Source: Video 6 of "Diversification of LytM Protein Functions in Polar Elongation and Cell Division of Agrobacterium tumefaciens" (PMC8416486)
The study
The authors delete or deplete LytM-domain proteins and an amidase (a cell wall hydrolase) in the rod-shaped plant pathogen Agrobacterium tumefaciens, which normally elongates from a cell pole, and follow growth and division by microscopy and viability tests.

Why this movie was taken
It films the ΔenvCΔamiC double mutant, lacking both EnvC (a LytM protein predicted to be catalytically inactive) and the amidase AmiC, for comparison with wild type and each single deletion filmed in companion movies. Cells grow on a 1.25% LB agarose pad at room temperature (about 23 °C). Single panel, differential interference contrast (DIC), greyscale; no fluorescent marker, so grey levels show optical relief only. One image every 5 min, 96 frames; the printed clock runs from 00:00:00 to 00:07:55, which fits days:hours:minutes (about 7 h 55 min). Scale bar 2 µm, bottom right.

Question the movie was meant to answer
How do cells lacking both EnvC and AmiC grow and divide over several hours, and what shape do the cells and their microcolonies take?

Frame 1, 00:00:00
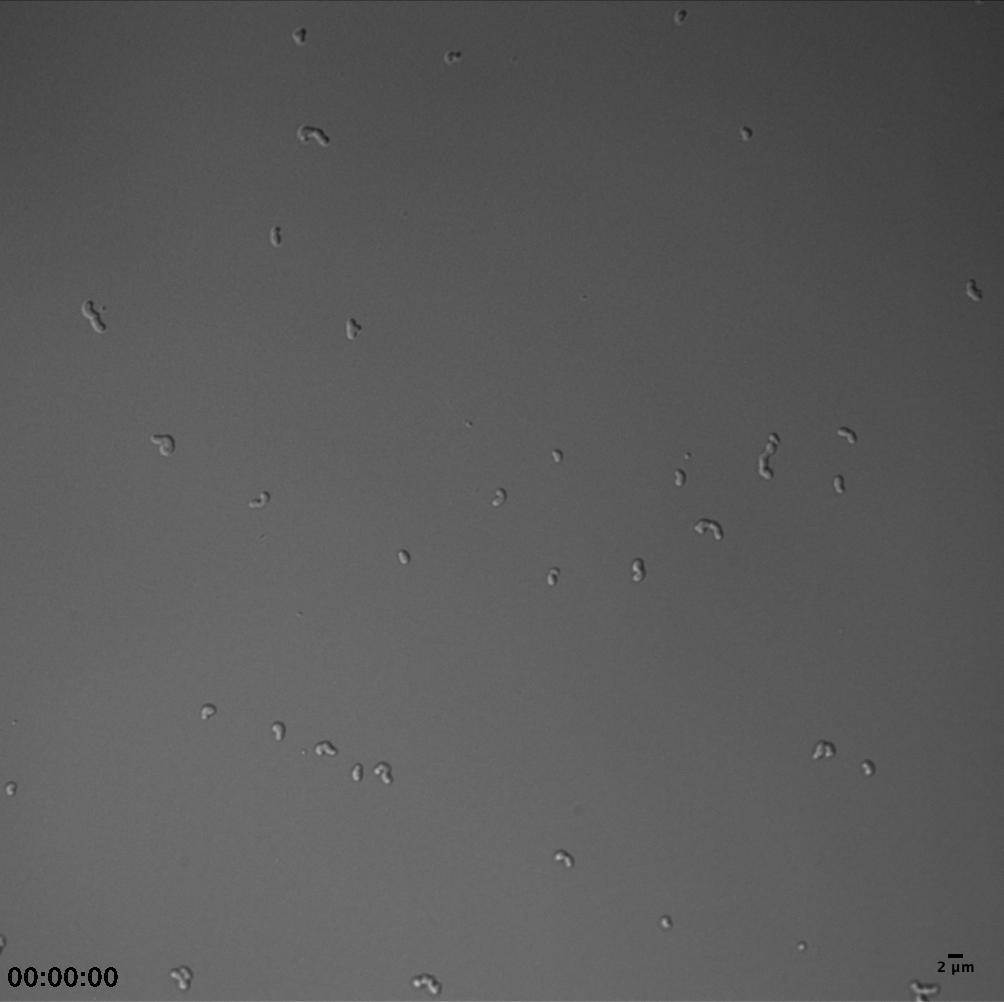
Agrobacterium tumefaciens normally grows by inserting new peptidoglycan at one pole, then shifts wall synthesis to midcell, where FtsZ organises constriction. To separate, the daughters must build a septal wall and also cut the peptidoglycan they share. Amidases such as AmiC do this by clipping the peptide stems from the glycan strands. EnvC is predicted to have no catalytic activity of its own; in E. coli its namesake switches amidases on at the division site, so it is probably an amidase activator here too. Removing both asks whether the cells can still split, and whether misregulated cutting also disturbs the pole and cell shape.

The population already carries a defect as filming starts, inherited from growth before the pad. Few cells are straight rods: many are short, curved or bean-shaped, about 2 µm long, while others are bent and lobed over roughly 4 to 6 µm, with notches suggesting constrictions begun but not finished. A few have three arms, consistent with an extra growth pole, though daughters still joined at an angle could look similar in DIC. The many small single bodies suggest that separation is impaired rather than abolished. Growth and division rates cannot be judged from one frame.

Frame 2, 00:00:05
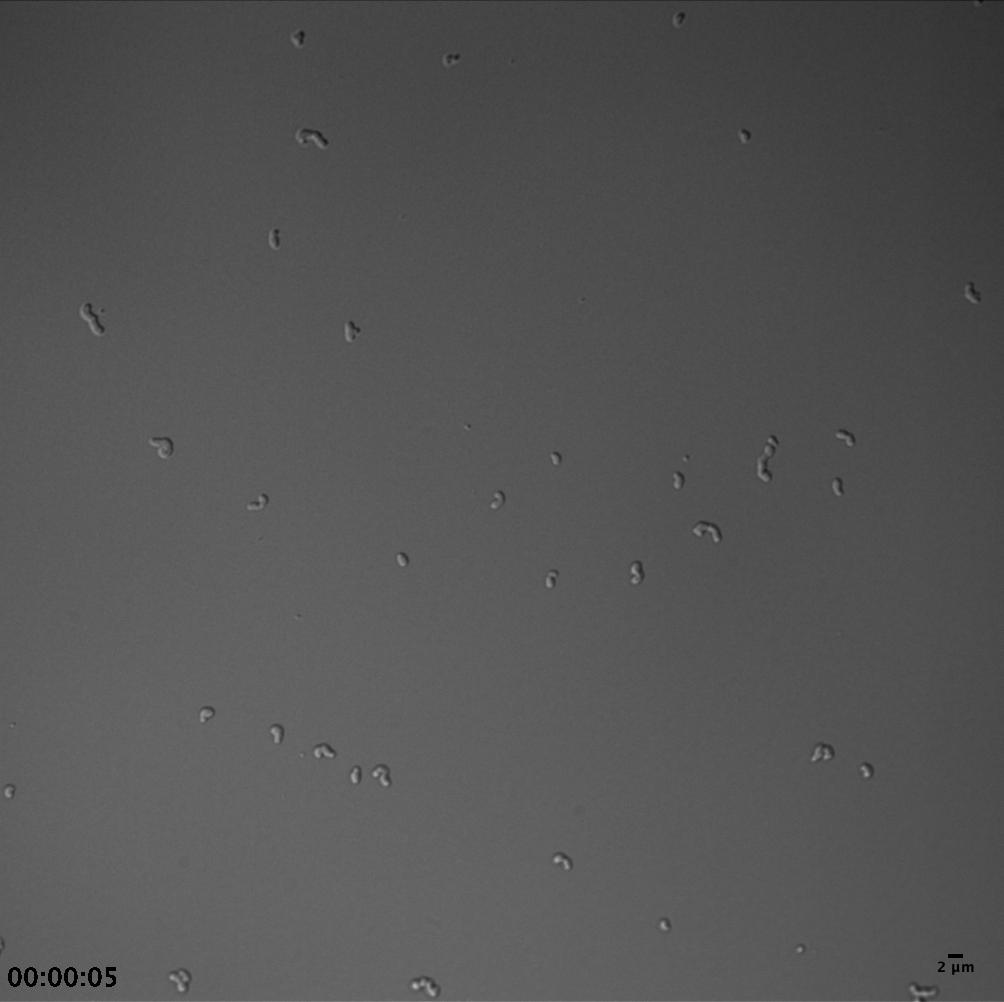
The cells did not visibly grow, divide or lyse in these five minutes. Each keeps its outline, including the bent, notched and three-armed ones, and the whole population shifts together by a fraction of a micrometre, which is stage or pad drift rather than motility. The cells therefore sit fixed against the agarose, so later changes in spacing or shape can be read as growth and separation.

This stillness does not mean wall synthesis has stopped. Agrobacterium in rich medium at this temperature typically needs a few hours to double, so a 2 µm cell would add probably less than 0.1 µm in this interval, too little to resolve in DIC. The notches neither deepen nor open, so their constrictions may be stalled or simply slow. Nor does the shared drift show whether lobes are still joined, since separate cells held in the pad would move together too.

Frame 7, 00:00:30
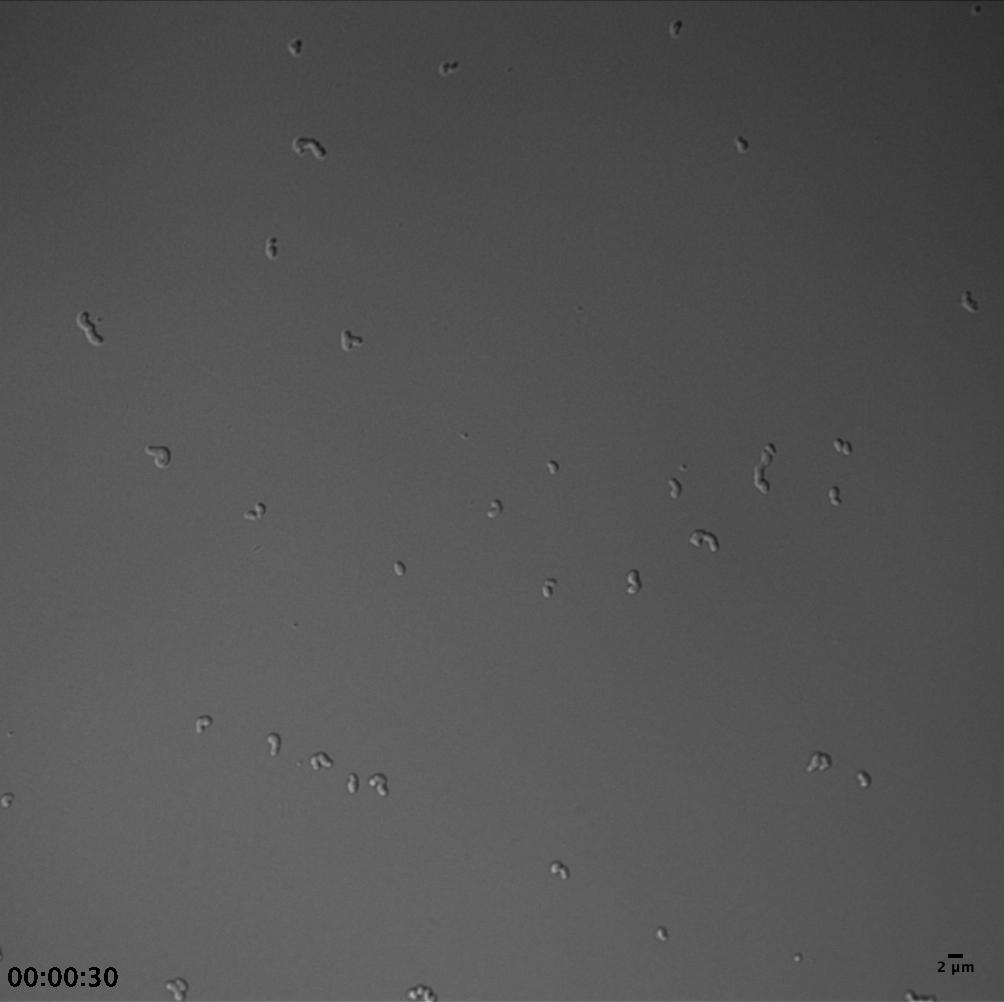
Cells lacking EnvC and AmiC can still complete a division quickly. Near the long chain, one bent rod keeps its shape until about 00:20, then within ten minutes snaps into two rounded halves that turn to lie side by side. A sudden turn like this probably means that most of the wall joining the halves has given way, although they stay touching and a remaining thread would be invisible. Other hydrolases probably do some of the septal cutting. Its curved neighbour has gained a waist, and the notch in the small angled cell further away is sharper, so constriction continues elsewhere too. Some of the notches I called possibly stalled were therefore just slow, although a slight focus change could exaggerate their relief.

The side arm of one three-armed cell lengthens gradually by about half a micrometre, giving it a clear T shape, while the crossbar keeps its length. This supports an active growth zone on that arm, probably an extra or misplaced pole, though an attached daughter growing at an angle remains possible.

No cell lyses. Twenty-five minutes is too short to say whether release is slower than normal.

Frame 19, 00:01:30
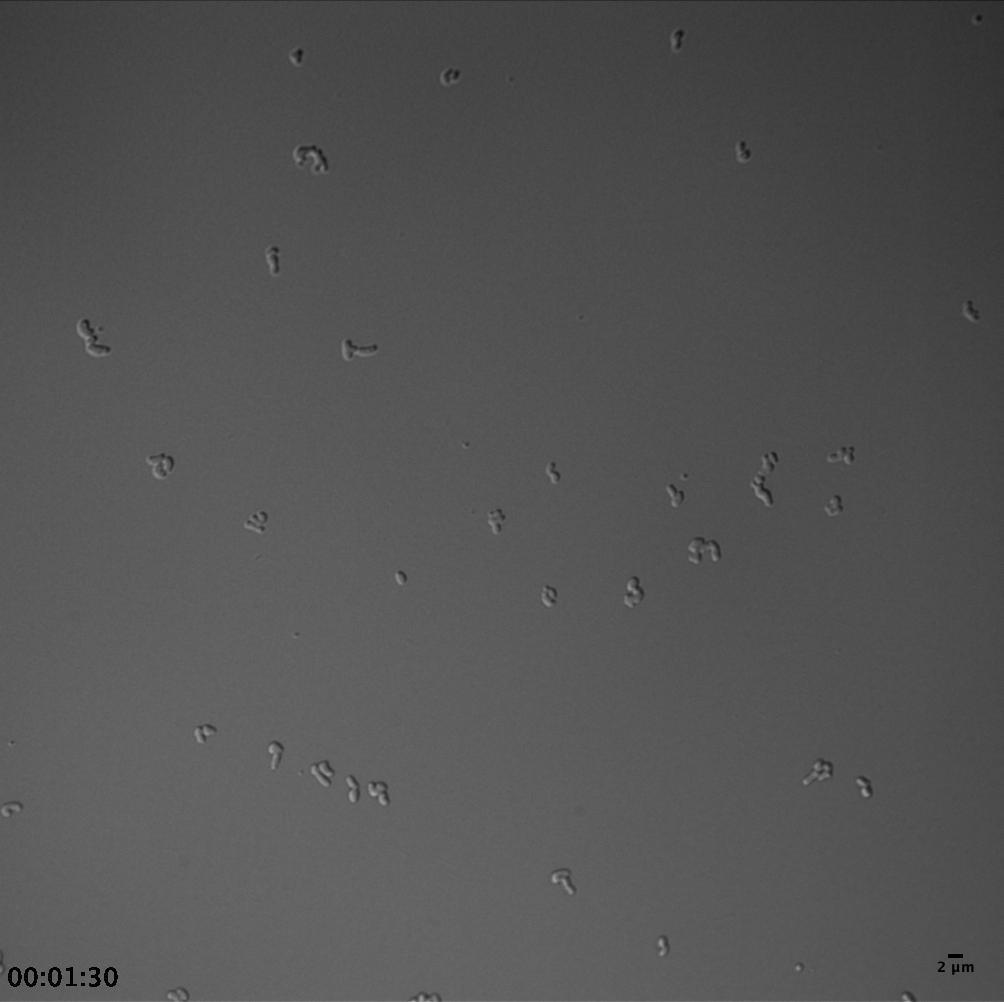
The mutant cells keep growing at restricted sites and dividing, and because their products stay close, individuals are turning into branched, lobed clusters. In the T-shaped cell the side arm extends steadily by about 2 µm in this hour while the crossbar hardly changes. Wall insertion is therefore concentrated in that arm, probably near its tip, though DIC cannot map synthesis. Other lobed cells also put out narrow arms, so polar-type growth survives, but often points in abnormal directions.

The long notched rod keeps its line for the first half hour, then bends at its constriction until its halves form a sharp V, and other cells become side-by-side rods or compact groups of three or four lobes. Growing halves that push against agarose while still meeting at one corner would pivot this way. This does not by itself reveal slow septal cutting: in the companion wild-type film daughters also turn and lie side by side. What sets the mutant apart is that the products are curved, lobed and branched instead of straight.

Growth is uneven: one small oval cell barely changes, and neither does a bent cell near the right edge or a small lobed one at the top. These may be dormant or nonviable. No lysis is evident.

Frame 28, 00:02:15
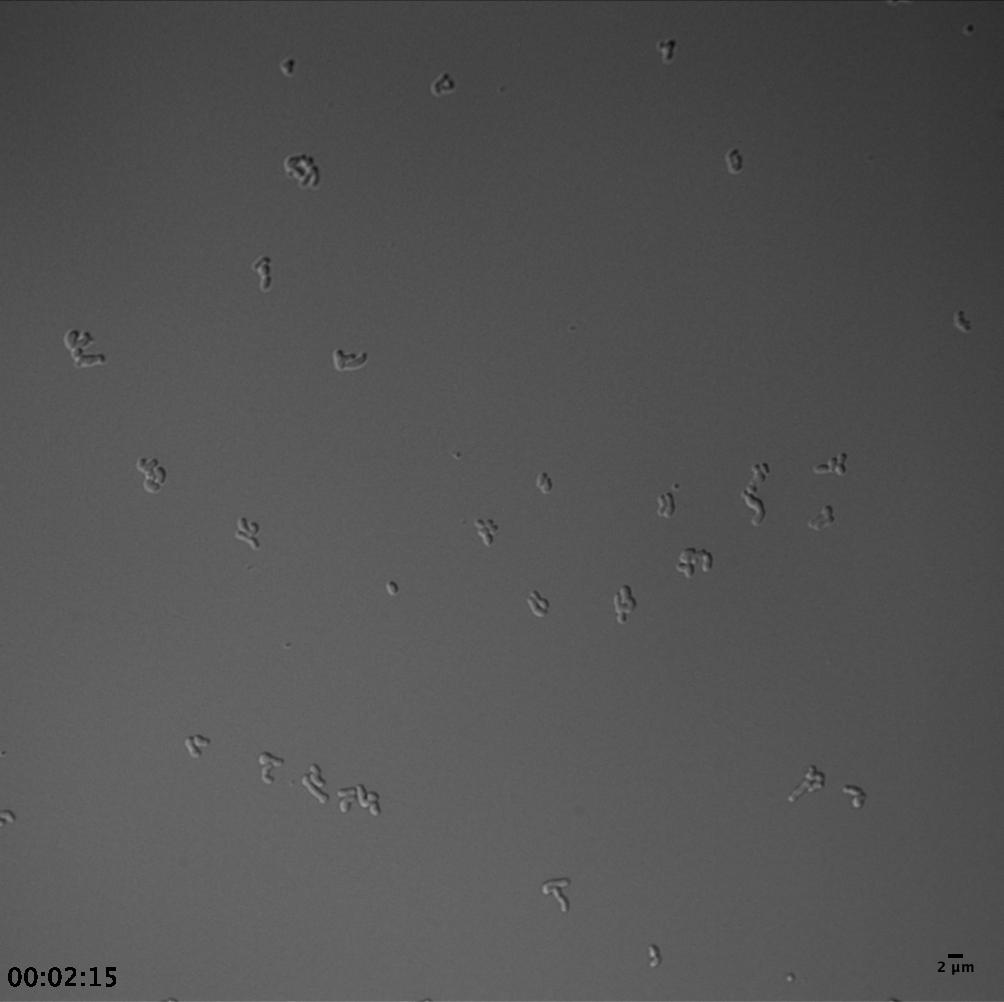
The lobes of each cluster now grow as separate units while staying packed together, so a mass founded by one cell turns into a branched or folded microcolony. The T-shaped cell near the V now divides across its long arm. The arm narrows close to its base by about 00:01:45, and over the next half hour the outer part swings at that joint and starts to slide alongside the stub left on the crossbar. The arm had therefore grown into a cell-length segment that could be cut off at its base, whether it began as an extra pole or as a daughter.

In the V-shaped pair, the upper half steadily puts out a side arm and becomes C-shaped, yet the halves still meet at the vertex. One hooked cell in the lower row also gains a side arm. Either could be an off-axis growth site or a daughter that has turned.

Several two-lobed cells become short rods lying side by side, and the arched chain fills its own hollow. Daughters elongating against agarose would fold like this whether a septal bridge still holds them or they have separated and slid, and wild-type daughters also come to lie side by side in the companion film. The small oval cell stays inert, and no lysis is evident.

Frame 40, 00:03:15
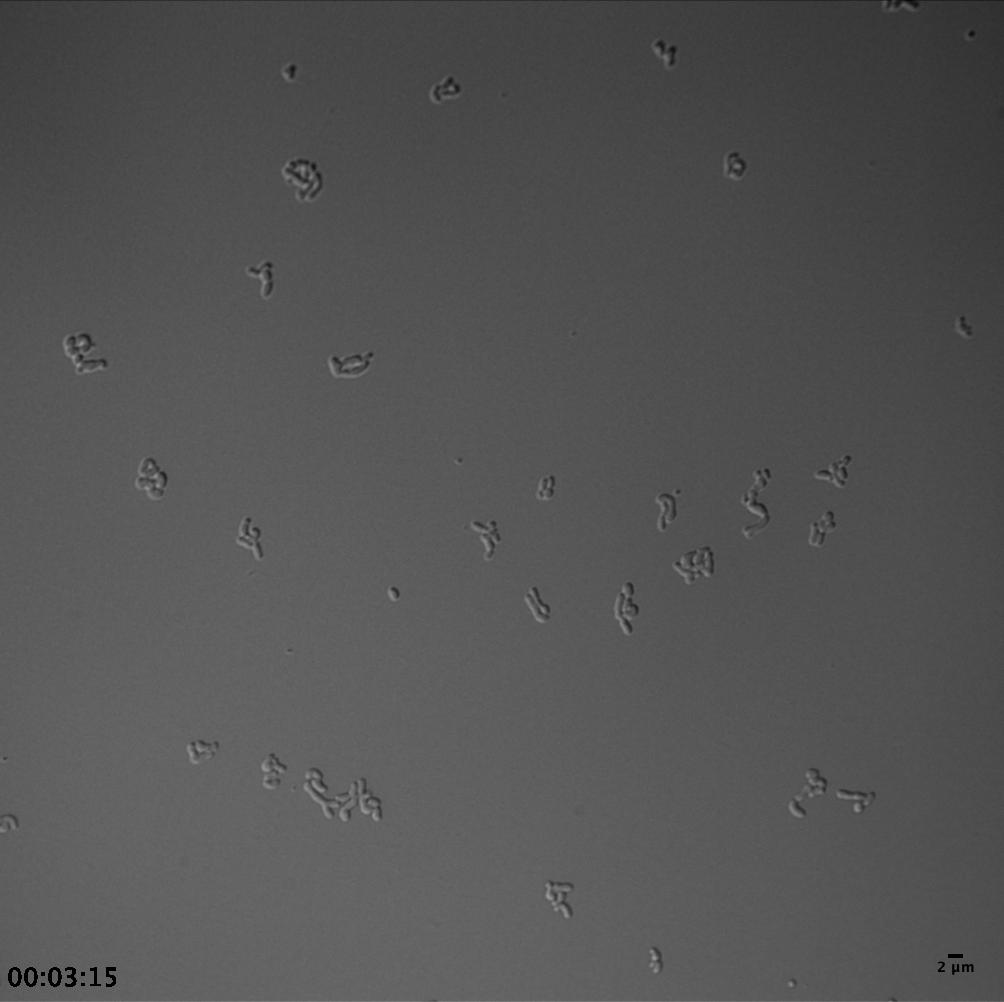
Division and new growth now reshape the outgrown arms. In the long-armed cluster beside the small hooked cell, the arm's tip swells at about 00:02:30 and grows out sideways as a curved segment, roughly 2.5 µm long by now. The joint with the straight arm narrows to a thin neck, but the two still meet there, so this is septation at an angle and not a clear escape. The arm of the lowest T-shaped cell also constricts, kinks at the constriction and breaks up into lobes.

Growth continues from many ends. The small hooked cell lengthens from about 3 to 5 µm and becomes branched, and the S-shaped cell extends a thin, hooked tail. In the T-shaped cell near the V, the stub left on the crossbar elongates alongside the arm segment that swung away, so the two curved cells enclose a boat-shaped loop. Because both partners grow while meeting at their ends, they probably bow apart.

In the lower row neighbouring clusters grow into contact. That contact shows that a shared mass need not come from one founder. No lysis is evident.

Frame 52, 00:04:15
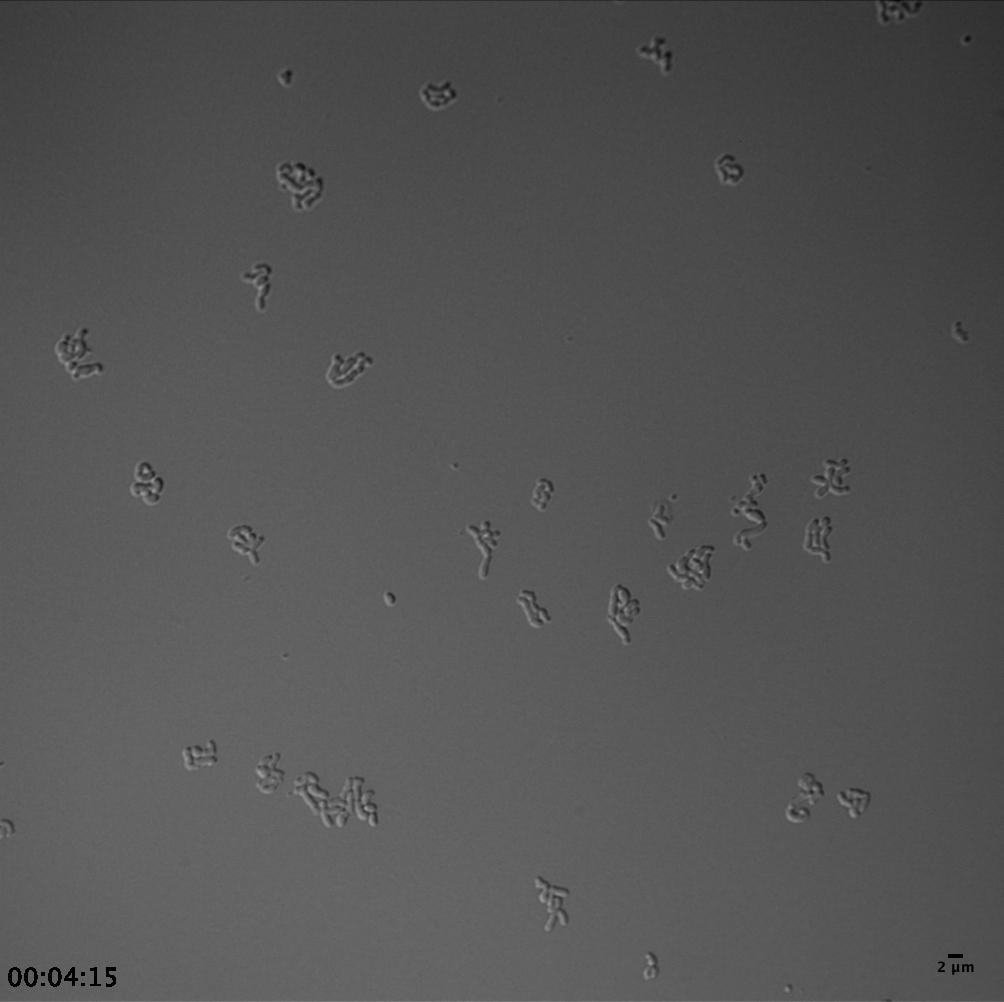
Growth continues in most clusters, but wall integrity now fails locally. The curved cell beside the S-shaped one keeps its outline for most of the hour and has just curled into a closed hook. Then, within the last five minutes, its arched upper part loses nearly all relief, leaving a faint, grainy remnant, while the lower rods and a short inner segment stay solid. Neighbours remain in focus, so this is probably lysis, the first seen here. Survival of the adjoining segments suggests that a closed membrane already separated the compartments, so cytoplasmic division can finish while daughters still sit together. The cause is uncertain: misregulated hydrolases or a weak septal or branch junction could rupture the wall. One outer rod of a colony in the companion wild-type film fades in a similar way, so a single event does not prove a mutant effect.

Elsewhere, the long-armed cluster to the left of the compact pair extends its lower arm by about 2 µm, and the far-left cluster pushes out a new arm. The boat-shaped loop opens and becomes more lobed, while other groups pack into parallel rods. Elongation and constriction therefore carry on around the lost compartment. The small oval cell remains inert.

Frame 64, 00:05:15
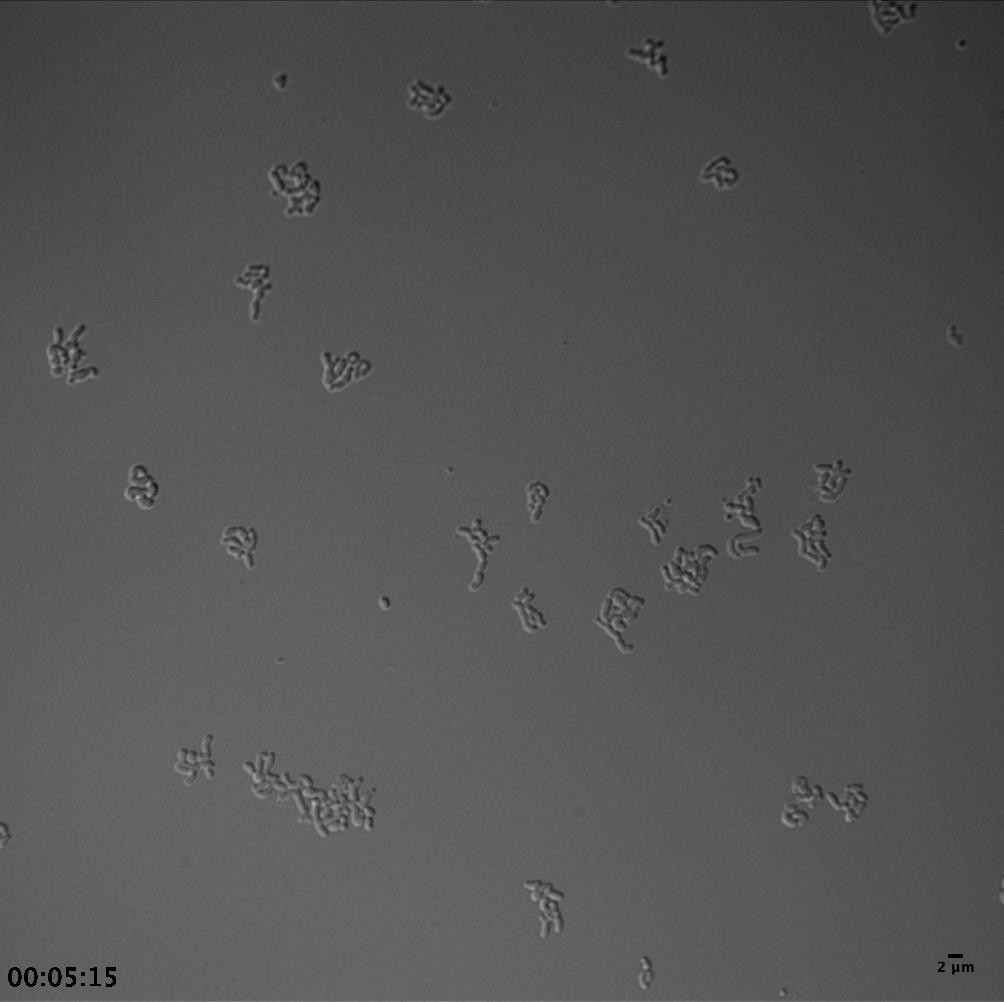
A second compartment now bursts while its neighbours survive. In the cluster at the upper right end of the central band, two short lobes on one side lose their relief together between 00:04:50 and 00:04:55, leaving a faint trace, and the remaining rods go on growing. This is probably lysis. The lower rods beside the first lysed compartment also persist and spread into a small forked group, strengthening the view that a membrane sealed them off before the rupture. The isolated cell near the right edge is a different case: its relief has declined slowly since filming began and it never grew, so it is an inert founder and not a sudden lysis.

Elsewhere growth turns closed clusters into open, branched ones. The boat-shaped loop and the compact ring at the top open into lobed, spread-out groups, probably because elongating segments push apart at their weakest joints. The end of the S-shaped cell's tail, already folded back an hour ago, lengthens so that the tail forms a U of distinct segments. The long arm of the T-like cluster pinches off a rounded end segment that stays in place. Both fit continuing septation, although DIC cannot show whether wall still bridges the segments.

In the lower row, a third cluster grows into the merged mass, so contact increasingly hides ancestry. The oval cell remains inert.

